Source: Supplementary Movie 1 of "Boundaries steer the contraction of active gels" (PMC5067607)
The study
The authors rebuild a cell-free network from purified rabbit skeletal muscle actin filaments and myosin II motor filaments. The drug blebbistatin keeps the motors inactive; blue light (488 nm) inactivates the drug and so switches on myosin in a chosen area. They vary the shape of the lit area and follow what the network does.

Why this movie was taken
It is the circular case. A circular area was activated by repeated scans with a blue laser spot just before filming (20 scans of 640 ms each in the matching figure; the number is not stated for the movie itself). The surrounding gel was not activated and stays connected to the circle. Only actin is shown, labelled with Alexa 647N phalloidin and imaged with a 633 nm laser that does not activate more myosin; the red-to-yellow-to-white scale runs from low to high signal. Single panel, confocal; the methods describe z-stacks shown as projections. One frame every 90 s, clock 0 to 90 min. Scale bar 200 µm.

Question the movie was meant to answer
What happens over time to the size, shape and actin signal of the activated circle and to the gel around it?

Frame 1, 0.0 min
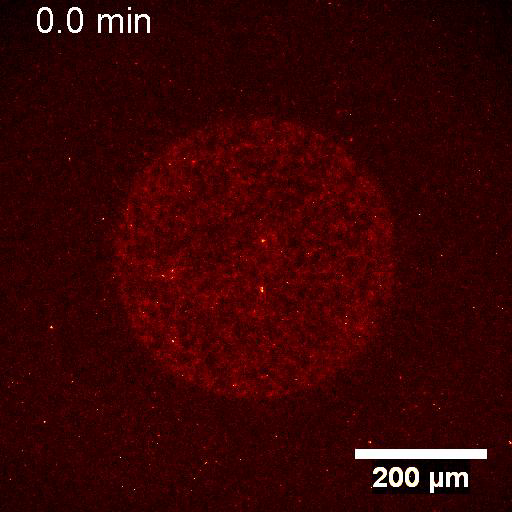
This is a stripped-down contractile network: actin filaments, stabilised and labelled by phalloidin, form a mesh linked by bipolar filaments of muscle myosin II. An active myosin filament uses ATP to walk its two ends along different actin filaments. In other disordered networks this yields net contraction rather than extension, largely because actin filaments buckle under compression but resist tension. Blebbistatin holds myosin in a state that binds actin weakly, so the gel stays quiet until blue light destroys the drug locally. The experiment asks how a disc of active motors behaves when it remains tethered all round to passive gel, which it must pull on or tear away from.

The lit gel has already begun to reorganise. Actin signal is higher and more mottled within a nearly circular patch about 425 µm across, whereas the surrounding network is dim and fairly uniform. The mottling suggests that newly active motors are gathering filaments into small bundles or clumps, though myosin itself is unseen and some direct effect of the blue scans on the signal cannot be excluded. The boundary is still round and no gap separates it from the passive gel, so large-scale contraction is not yet evident. The scattered bright specks, inside and outside, are probably actin aggregates unrelated to activation.

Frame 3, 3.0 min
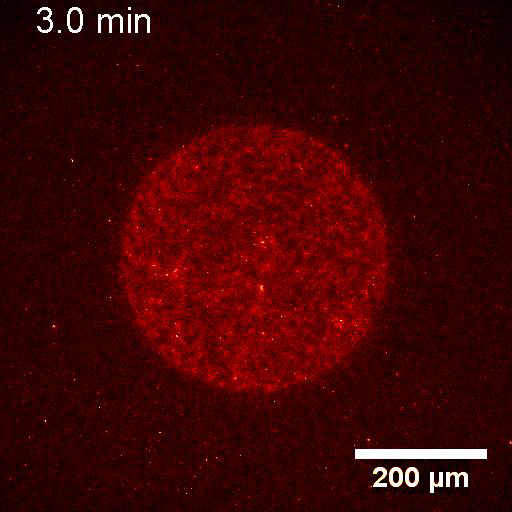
The active network is now contracting as one connected body, and it is pulling the passive gel with it. The lit disc has shrunk by about 20 µm, from roughly 425 to 405 µm across in 3 min, at a roughly steady pace, and stays round. Tension therefore appears to be carried fairly evenly around the rim, rather than the gel collapsing into separate clumps.

The actin aggregates serve as tracers embedded in the mesh. Those near and just outside the rim have moved inward by about 10 µm, those around 320 µm from the centre by about 4 µm, and those beyond 350 µm by 2 µm or less. This fading displacement is what an attached, deformable gel would show, and no tear is visible.

Actin signal within the disc rises and its edge sharpens, consistent with filaments being packed together. The brightening, about 40%, is greater than the roughly 9% loss of area would give by itself, so bundling or thinning in depth, neither resolved here, may contribute.

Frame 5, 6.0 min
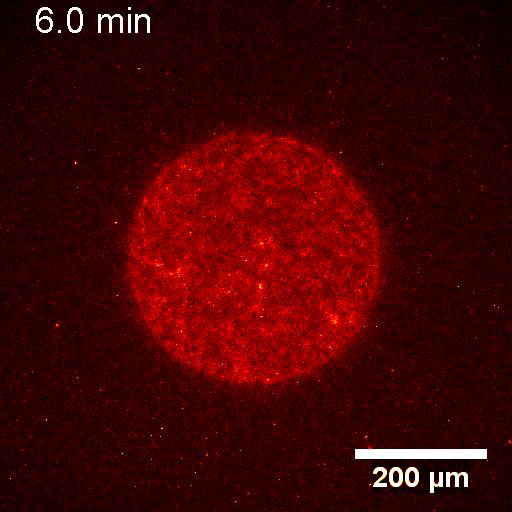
The disc keeps contracting and quickens slightly: its diameter falls by about 22 µm in 3 min, from about 405 to 383 µm, against some 20 µm in the previous 3 min. Relative to its size, the active mesh now shortens by about 1.8% per min rather than 1.7%. Perhaps, as filaments are drawn together, more motors find partners to pull on, though the change is small and myosin activity is not measured here.

Shortening is spread through the whole disc rather than confined to its rim. Aggregates near the centre barely move, while those farther out shift inward roughly in proportion to their distance, each by about 5–6%, matching the shrinkage of the diameter. Actin signal rises throughout, as expected when the same filaments occupy less area.

The passive gel still follows. Tracers just outside the rim move inward by about 10 µm and more distant ones by 2–6 µm. Faint radial streaks at the rim may be filaments aligning under tension. No gap has opened, so the attachment is holding and the circle keeps its shape.

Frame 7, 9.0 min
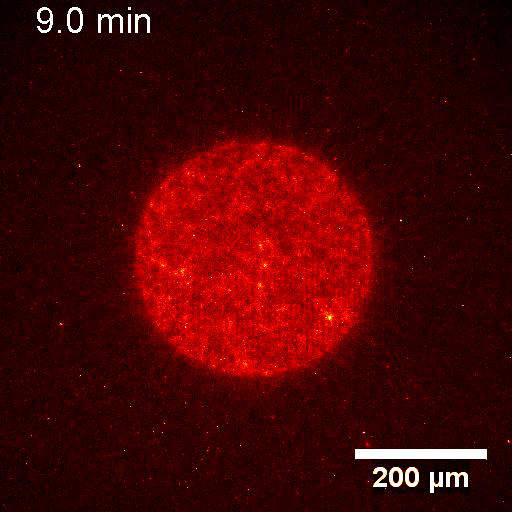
The motors are still shrinking the disc at a steady pace: its diameter falls from about 383 to 360 µm, some 22 µm in 3 min and evenly split across the interval. It has now lost over a quarter of its starting area. Because the same pace is shared by a smaller disc, each stretch of active mesh is shortening slightly faster, by about 2% of its length per min against 1.8% before. That is compatible with motors engaging a little better as filaments are gathered, and shows that the surrounding gel and the drag of fluid squeezed through the mesh are not yet holding the motors back.

The active mesh compacts without breaking into clumps. The same aggregates keep their arrangement and move inward roughly in proportion to their distance from the centre, while actin signal rises across the disc as its filaments pack closer.

The passive gel still yields rather than tears. Tracers just outside the rim move about 11 µm inward, matching the rim itself, so the boundary appears not to be slipping. Tracers over 300 µm from the centre move roughly 4–8 µm, showing that the pull reaches far. The disc stays round, suggesting balanced pull around it.

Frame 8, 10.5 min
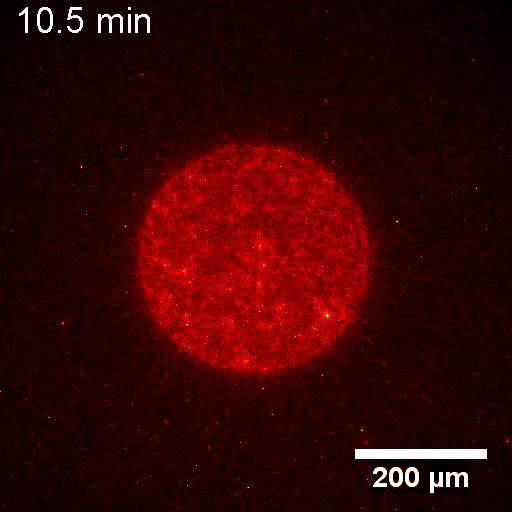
The motors keep shrinking the disc at about the same pace: its diameter falls from roughly 358 to 346 µm in 1.5 min, and about a third of the starting area is now gone. The force has not run down, nor has the passive gel yet stalled it.

Shortening is still shared throughout the active mesh. Aggregates near the centre hardly move, while a bright one towards the rim shifts about 5 µm inward, nearly 4% of its distance from the centre and close to the 3–4% shrinkage of the whole disc.

Tracers just outside the rim follow by about 5–6 µm, and those around 300 µm from the centre by about 3 µm. The attachment therefore still holds, with no gap, and the disc stays round.

Actin signal drops in both disc and surroundings, so imaging or fading of the dye is likelier than filament loss; the disc's continuing compaction must be judged from tracer motion here.

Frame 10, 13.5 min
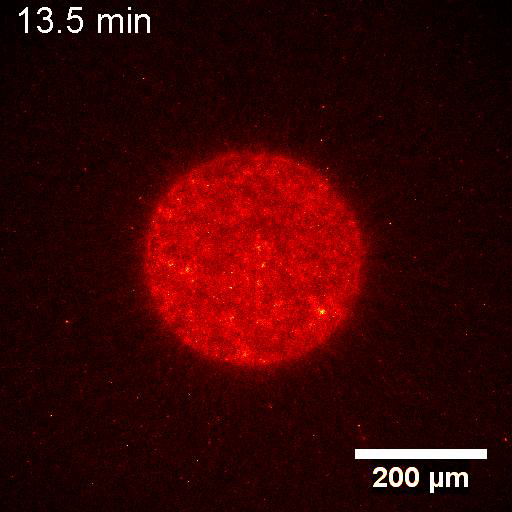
The motors keep shortening the network at an undiminished rate: the disc shrinks from about 346 to 326 µm across in 3 min, evenly over the interval, leaving roughly 60% of its starting area. Neither motor exhaustion nor elastic resistance from the passive gel has yet slowed it.

Contraction still runs through the whole active mesh. A bright aggregate towards the rim moves about 8 µm inward, nearly 6% of its distance from the centre, matching the 6% loss of diameter.

The passive gel follows by about 10 µm beside the rim, 7–9 µm around 300 µm from the centre and 5–6 µm near 400 µm. This decline, roughly inverse with distance, is what a continuous, tethered gel would show. Faint radial streaks persist at the rim, and no gap opens.

Actin signal climbs again inside the disc, consistent with denser packing, but the surroundings and their aggregates stay at the lower level reached in the single step at 10.5 min. A sudden, lasting drop everywhere is probably a change in imaging, not gradual dye fading or filament loss, so signal before and after that step should not be compared directly.

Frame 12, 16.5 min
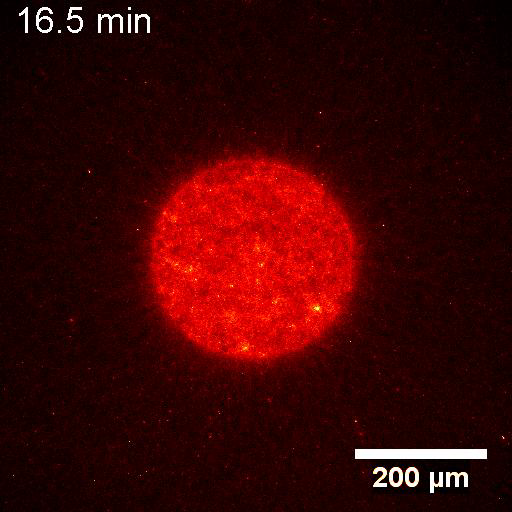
The motors are still drawing the disc in at an almost unchanged pace. It narrows from about 326 to 307 µm, fairly evenly over the 3 min, so it now covers little more than half its starting area. Two bright aggregates towards the rim move 8–10 µm inward, about 6–7% of their distance from the centre, so the whole active mesh is still shortening. Its actin signal rises again, as expected when the same filaments crowd into less space.

The passive gel still follows without a gap: tracers move about 9–10 µm near the rim, 7–8 µm around 300 µm from the centre, and 4 µm beyond 380 µm. In a flat sheet, a pull fading roughly inversely with distance means that each patch lengthens radially and narrows around the circle with little change in area. This could explain why the surroundings stay dim and why faint radial streaks persist at the rim, probably filaments turned along the pull.

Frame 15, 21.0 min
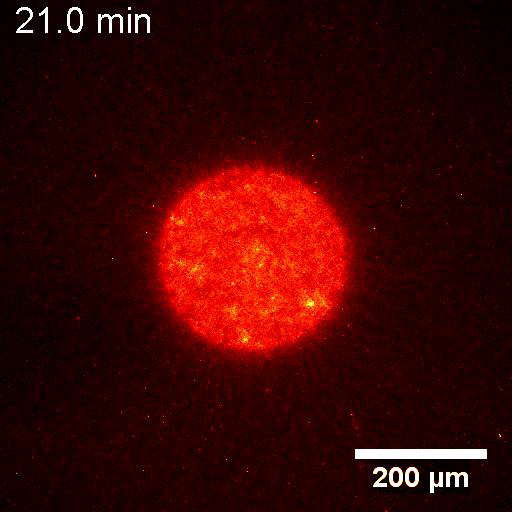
The motors keep compacting the disc at a similar pace: it narrows from about 307 to 280 µm over 4.5 min, evenly throughout, leaving about 45% of its starting area. Three aggregates towards the rim shift about 12–13 µm inward, 9–10% of their distance from the centre, so the active mesh still shortens nearly uniformly. Its actin signal rises and its denser patches brighten, but the aggregates keep their arrangement, so the mesh remains linked rather than breaking into separate foci.

The attachment holds without a gap. Passive-gel tracers move about 14 µm near the rim and around 240 µm from the centre, 11 µm around 290 µm, 8–10 µm around 385 µm and 5–6 µm near 480 µm. Close to the rim that is flatter than the inverse law I suggested earlier, so gel beside the disc is probably losing area and compacting; farther out the fall is nearer to inverse, with too few tracers to say whether distant gel is stretched. The slightly brighter actin haze around the rim fits compaction there, though blur from the disc could contribute.

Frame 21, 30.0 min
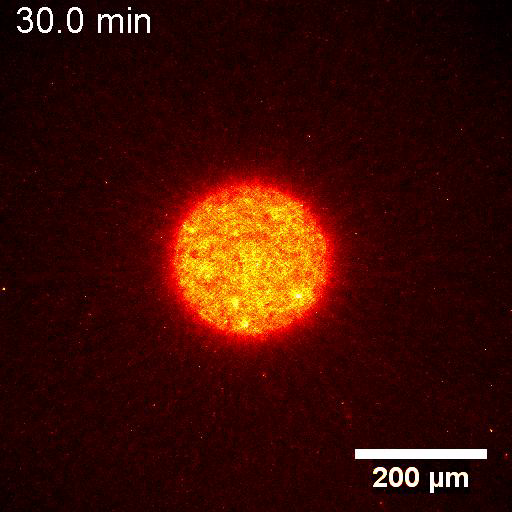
The active disc is still contracting without breaking up. Its edge slows a little, narrowing from about 280 to 230 µm over 9 min, some 5.5 µm per min against about 6 before, and leaving roughly 30% of its starting area. Relative to its shrinking size, however, the mesh still shortens by about 2.2% per min, so the motors are not visibly failing: a smaller mesh has fewer shortening units across it. Aggregates towards the rim move about 20 µm inward, 16–19% of their distance from the centre, and keep their arrangement while actin signal rises strongly, as expected when filaments crowd together.

Passive gel is drawn in by about 25 µm near the rim, 20–23 µm around 280 µm from the centre and 9–16 µm beyond 450 µm. These movements fade more slowly with distance than an inverse law, so gel outside the circle is losing area over a wide zone rather than being stretched. No gap opens. The brighter actin collar around the disc supports passive gel compacting there, although blur may add to it.

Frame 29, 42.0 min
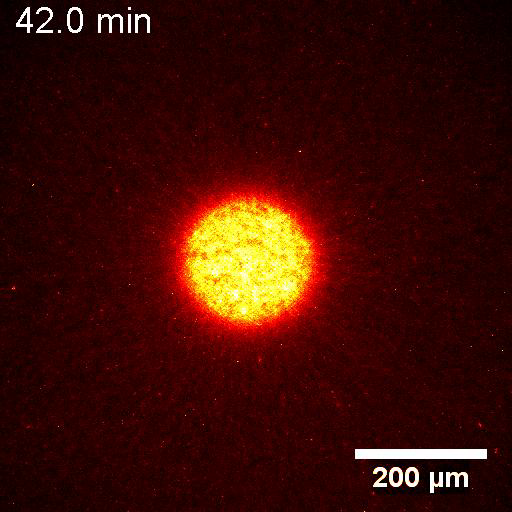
The active mesh has begun to slow, but only mildly. Its internal pattern of denser and sparser patches shrinks by about 21–22% in 12 min, its relative rate easing from just over 2% to about 1.9% per min. The bright edge narrows slightly less, from about 230 to 185 µm, mostly in the first half. Crowding, harder fluid drainage, rising outside tension or intact blebbistatin diffusing back in could each explain a gentle slowing.

The small mismatch matters: if the mesh inside shortens more than the bright edge, the edge is no longer quite the rim of the lit gel. Compacted unlit gel drawn against the disc is probably becoming bright enough to count as part of it. Actin signal climbs towards the top of the display scale, and the collar outside brightens too.

The surrounding gel still follows without a gap. Tracers 140–205 µm from the centre move 24–26 µm, about what the lit gel's own rim should move, while those around 280 µm move 22 µm and those beyond 360 µm 13–22 µm. This slow fading with distance means that the outer gel loses area widely. Weak motor activity outside the circle could do this, but so could passive filaments that carry tension radially and buckle sideways; in modelled fibre networks such buckling lets stress reach farther (PMC9280074).

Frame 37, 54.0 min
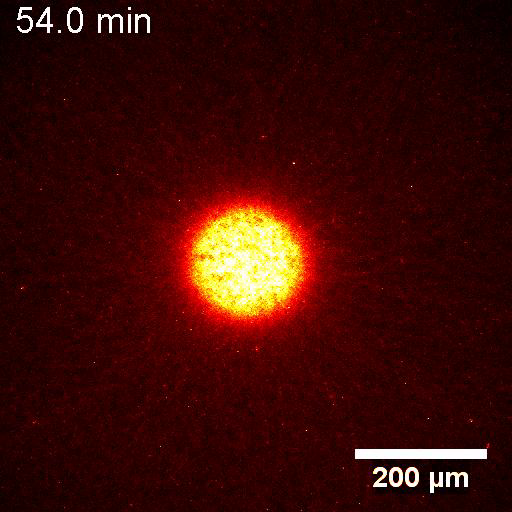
The motors are still winning: the active mesh shortens by about 19% in 12 min, near 1.7% per min against 1.9% before. Denser and sparser patches keep their arrangement, so the mesh stays linked. The bright edge under-reports this, narrowing only from about 185 to 157 µm, some 15%, probably because compacted unlit gel keeps joining the bright body from outside. Judged by the patches, the lit gel is now about a third of its starting diameter. Actin signal nears the top of the display scale at the centre, so it too begins to under-report packing.

The surrounding gel keeps pace with the lit gel's true rim, which should move about 17 µm. Tracers move 18–20 µm at 110–160 µm from the centre, about 17 µm at 160–300 µm and 11–19 µm beyond 330 µm. Motion this even means that each ring of outer gel is squeezed around the circle as it moves in, feeding the bright collar. A pull from the disc through a simple elastic sheet should fade much faster, so the outer gel may contract weakly itself, perhaps from residual or stray-light-activated myosin, although radially aligned filaments acting like ropes remain an alternative. No gap opens, and the disc stays nearly round.

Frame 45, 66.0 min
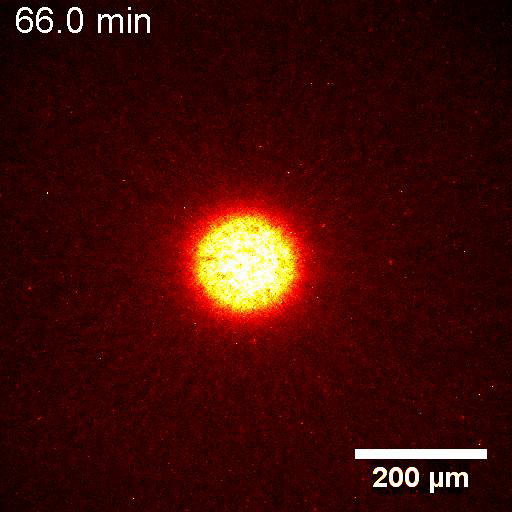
The active mesh is slowing gently rather than reaching a limit. Its patches draw together by about 17% in 12 min, near 1.6% per min, hardly less than before, so crowding is not yet a strong brake. The bright edge gives a different impression, narrowing only from about 157 to 139 µm, or 11%. Sparser patches that sat at the bright margin move inward away from it, which shows material crossing the apparent edge: unlit gel is being packed onto the disc until it looks like part of it. The lit gel itself is probably now a little over a quarter of its starting diameter.

The patches keep their arrangement, so the mesh still shortens as one linked body. The centre outshines the margin, perhaps because it is denser or thicker in depth, and perhaps because the margin now includes gel that joined later.

Outside, aggregates move inward by 13–14 µm almost regardless of distance, from about 95 µm to beyond 350 µm from the centre, slightly more than the 12–13 µm expected of the lit gel's own rim. Attachment to the disc alone should give the largest pull at the rim, so weak contraction outside the circle is supported. No gap opens.

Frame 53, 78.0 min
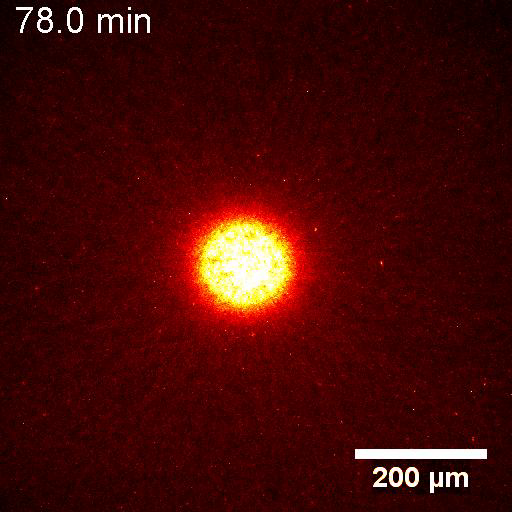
The lit mesh is still the most strongly contracting part of the gel. Its sparser patches keep their arrangement and close on the centre by about 17% in 12 min, near 1.5% per min, a slow decline from before. The bright edge narrows by only about a tenth, from roughly 139 to 124 µm, because dense gel from outside continues to accumulate there; patches once at the margin now lie clearly inside it. Neither motor failure nor a packing limit is therefore evident, though either may be starting to act.

The outer gel closes in from all sides: aggregates move 11–12 µm at every distance from about 85 to beyond 400 µm from the centre. Beside the disc that is an 8–10% loss of radius, roughly half the mesh's own shortening, so the unlit gel compacts more weakly than the lit gel. Yet its movement slightly exceeds the 10 µm expected of the lit gel's rim and does not fade outward, which a pull from the disc alone should not produce. This strengthens the case for weak contraction outside the lit circle. No gap opens, and the boundary stays nearly round. Saturated actin signal across about a third of the core hides further packing there.

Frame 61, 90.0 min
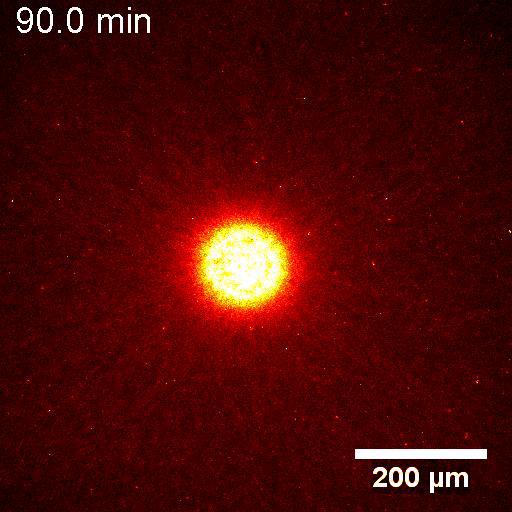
The lit mesh is still contracting at the end, more slowly but not stopped. Its internal patches draw in by about 15% in 12 min, near 1.3% per min, roughly 60% of the peak rate. The bright body hardly shows it, narrowing by only 6–7%, from about 124 to 116 µm. Sparser patches that once lay at its margin are now encircled by a bright rim, so that rim is probably unlit gel compacted onto the disc. Followed by its patches, the lit gel has shrunk to about a fifth of its starting diameter, and roughly half of the bright area is likely to be gel that came from outside. Crowding, waning motors or returning blebbistatin could all explain the gentle slowing.

Outer gel keeps closing in almost evenly: aggregates move 8–12 µm beside the disc and 10–11 µm from 160 to beyond 400 µm from the centre, against about 7 µm expected at the lit gel's own rim. The actin collar thickens. Movement that is undiminished far out would be odd if the disc alone pulled, so incompletely inhibited myosin probably contracts the outer gel too, perhaps helped by blebbistatin being diluted as it diffuses towards the lit zone; an unlit control would test this. The disc stays nearly round and no gap has opened at any stage shown.

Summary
Myosin II filaments link and pull actin filaments in this cell-free gel. Blue light destroys blebbistatin and frees the motors to work. The lit disc, about 425 µm across at 0 min, contracted as one linked body. Aggregates and patches in the mesh moved inward roughly in proportion to their distance from the centre, so shortening was shared throughout rather than confined to the rim. The disc narrowed to about 360 µm by 9 min, 280 by 21 and 230 by 30. Its relative shortening rose from about 1.7% to 2.2% per minute by about 20 min and held there until 30. It then slowed gently, to about 1.6% per minute near 60 min and 1.3% at the end, perhaps through crowding, weakening motors or returning blebbistatin. The unlit gel stayed attached and was drawn inward. From about 30 min, it packed against the disc until the bright edge no longer marked the lit gel's rim: the bright body measured about 157 µm at 54 min and 116 at 90, while the pattern inside it kept shrinking faster.

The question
The bright circle shrank to between a quarter and a third of its starting diameter while staying nearly round, and its actin signal rose strongly. Followed by its internal patches, the lit gel itself shrank to about a fifth of its diameter, or 4% of its area, and had not stopped. The surrounding gel moved inward without a visible gap and formed a dense collar. The movie answers shape and attachment clearly: compare 0, 9, 21, 54 and 90 min. Size needs care after 30 min, because the bright edge gathers unlit gel. The signal question is answered only partly: all signal steps down at 10.5 min, probably from imaging, the core begins to reach the top of the scale from 54 min, and depth is not shown. Whether the unlit gel is purely passive also remains open, since myosin is unseen and no unlit control is shown. One circle cannot show how the result depends on shape.

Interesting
First, the disc's relative shortening rate stayed near 2% per minute from about 6 to 36 min, although its diameter nearly halved. Contractile units spread through the mesh could set this pace, with outside resistance secondary. In a two-dimensional actomyosin network, edge speed likewise grew with the size of the lit area (PMC5007339). I am confident of the rate, less of the cause. Circles of different sizes, or a disc cut free from its surroundings, would test it.

Second, the apparent slowing of the late disc is largely an effect of unlit gel joining its bright edge. Sparse patches at the margin at 66 min lie well inside it by 90 min. I am fairly confident; a second label marking only the lit gel would test it.

Third, late on, unlit gel moved inward by nearly the same amount from beside the disc to beyond 400 µm, and slightly more than the lit gel's own rim; the background signal also rose after 42 min. Residual or stray-light-activated myosin could be contracting it. Radially aligned filaments could spread a passive pull far, but would not easily make outer gel move more than the rim. I am moderately confident. An unlit control, more blebbistatin and full-depth tracer maps would test this.

Fourth, the disc's centre shifted by nearly 20 µm, mostly after 21 min, and the surrounding gel shifted with it by a similar amount. That points to stage drift or movement of the whole gel rather than uneven anchoring of the disc alone. Fixed beads on the glass would separate these.

